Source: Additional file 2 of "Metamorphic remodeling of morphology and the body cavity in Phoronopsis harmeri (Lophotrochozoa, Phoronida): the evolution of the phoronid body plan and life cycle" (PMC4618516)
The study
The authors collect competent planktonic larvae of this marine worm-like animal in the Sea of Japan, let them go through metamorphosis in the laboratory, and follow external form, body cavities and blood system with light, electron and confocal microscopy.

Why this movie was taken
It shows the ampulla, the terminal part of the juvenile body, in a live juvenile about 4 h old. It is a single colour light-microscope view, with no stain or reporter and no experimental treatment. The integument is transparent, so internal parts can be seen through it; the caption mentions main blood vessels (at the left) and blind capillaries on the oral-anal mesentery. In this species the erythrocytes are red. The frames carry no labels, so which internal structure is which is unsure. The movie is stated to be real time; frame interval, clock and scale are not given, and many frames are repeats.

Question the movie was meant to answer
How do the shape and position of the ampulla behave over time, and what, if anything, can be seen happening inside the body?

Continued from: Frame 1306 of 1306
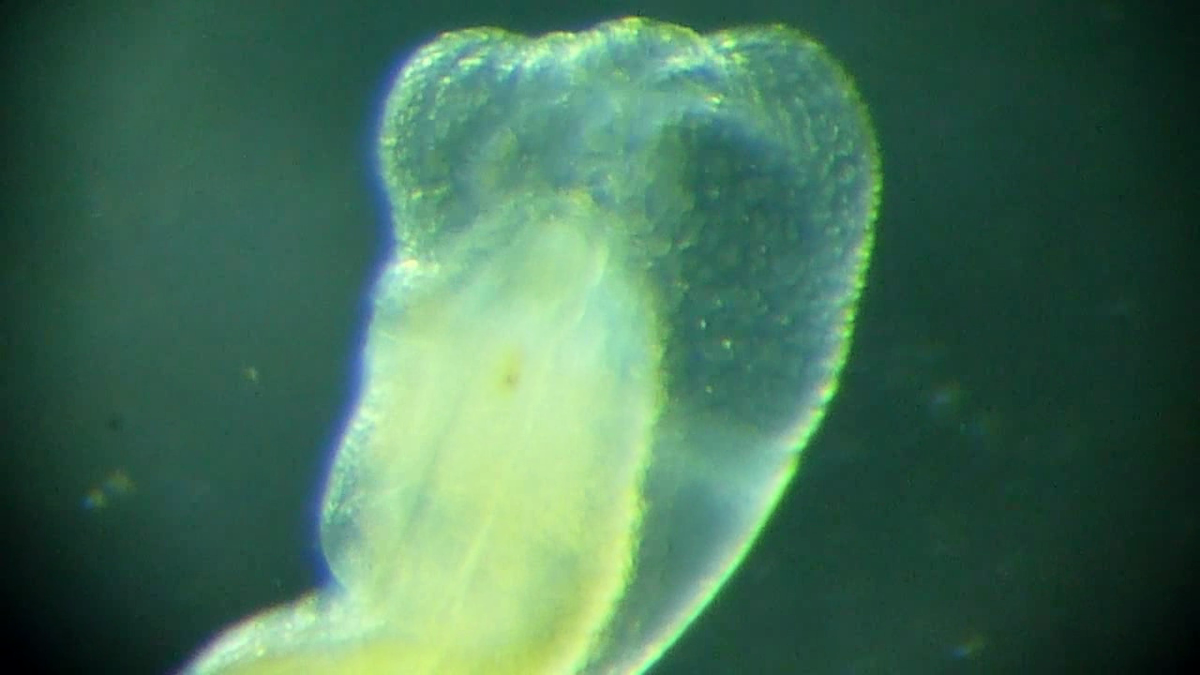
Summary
The ampulla works as a hydrostatic bulb: body-wall muscles squeeze coelomic fluid around a loosely suspended gut. Muscle roles are inferred from shape. Because the frame interval is not given, times are frame numbers.

The juvenile starts with an inflated, bent ampulla (frame 1). It forms a basal neck (by 199), then shortens into a boxy, wrinkled shape (256–349), probably by longitudinal contraction. A waist isolates a clear terminal bulb (469), releases (580), closes again (634), and re-forms after another release (799), holding through 808. The ampulla then bends until its tip folds into a hood (952–970), unfolds into a finger-like bulb (1066) and broadens (1102). The squeeze moves tipward while the gut advances (1240), and finally the tip puckers into three lobes (1306).

The gut slides and tilts with these changes. Loose specks show the fluid moving: tipward past the gut as the bulb fills (about 1040–1075), and back toward the trunk as it shortens (1249–1306). Surface bumps crowd into rows during shortening and spread during inflation, fitting epidermis gathered and stretched by muscle.

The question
The movie answers the first part clearly: the ampulla repeatedly inflates, shortens, constricts and bends, without settling into one shape (frames 1, 349, 634, 970 and 1306). Its position also changes as the trunk bends and straightens, although some displacement is shared by debris outside and is not the animal's own movement.

The second part is answered in part. The gut shifts within the coelom, coelomic fluid flows, and an arched structure on the gut front swells and collapses about every 60 frames until about 270, most probably a contractile vessel. Finger-like tubes beside a strand in the bulb (394–466), and filaments near the gut front (from about 910), fit the blind capillaries on the mesentery named in the caption. A faintly redder band on the concave gut margin (61–151) may be a main vessel. I could not resolve erythrocytes or blood flowing within a vessel, and the beat cannot be followed after the view changes.

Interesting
1. The arch collapses near frames 29, 84, 146, 207 and 262, and refills near 54, 110, 170 and 231, while the body wall changes slowly and the gut reverses direction. I am confident of the rhythm and fairly sure that it is a beating vessel; its contents are unknown. In this species, coelomic fluid movement during metamorphosis is reported to drive erythrocytes from larval blood masses into the vessels [PMC4026883], so a vessel with its own beat would add a second pump. Faster imaging at haemoglobin's absorption, with the frame rate recorded, and phalloidin staining of the vessel wall would test this.

2. Double-sided waists recur near the gut front (469, 634, 799–808), while later squeezes form nearer the trunk or move tipward (1102–1240). Circular muscle may have a favoured constriction region without being a fixed sphincter. I am fairly sure of the recurrence, but not of its control. Phalloidin and nerve staining, with timed tracking of several juveniles in and out of sediment, would test this.

3. The bumpy wall ends at a transverse line in several frames (1066, 1240 and 1306), though not at 1102. This could mark a gland-rich terminal epidermis suited to burrowing or anchoring. I am moderately sure the boundary is real, but unsure about glands. Scanning electron microscopy and mucus staining at fixed focus would test it.

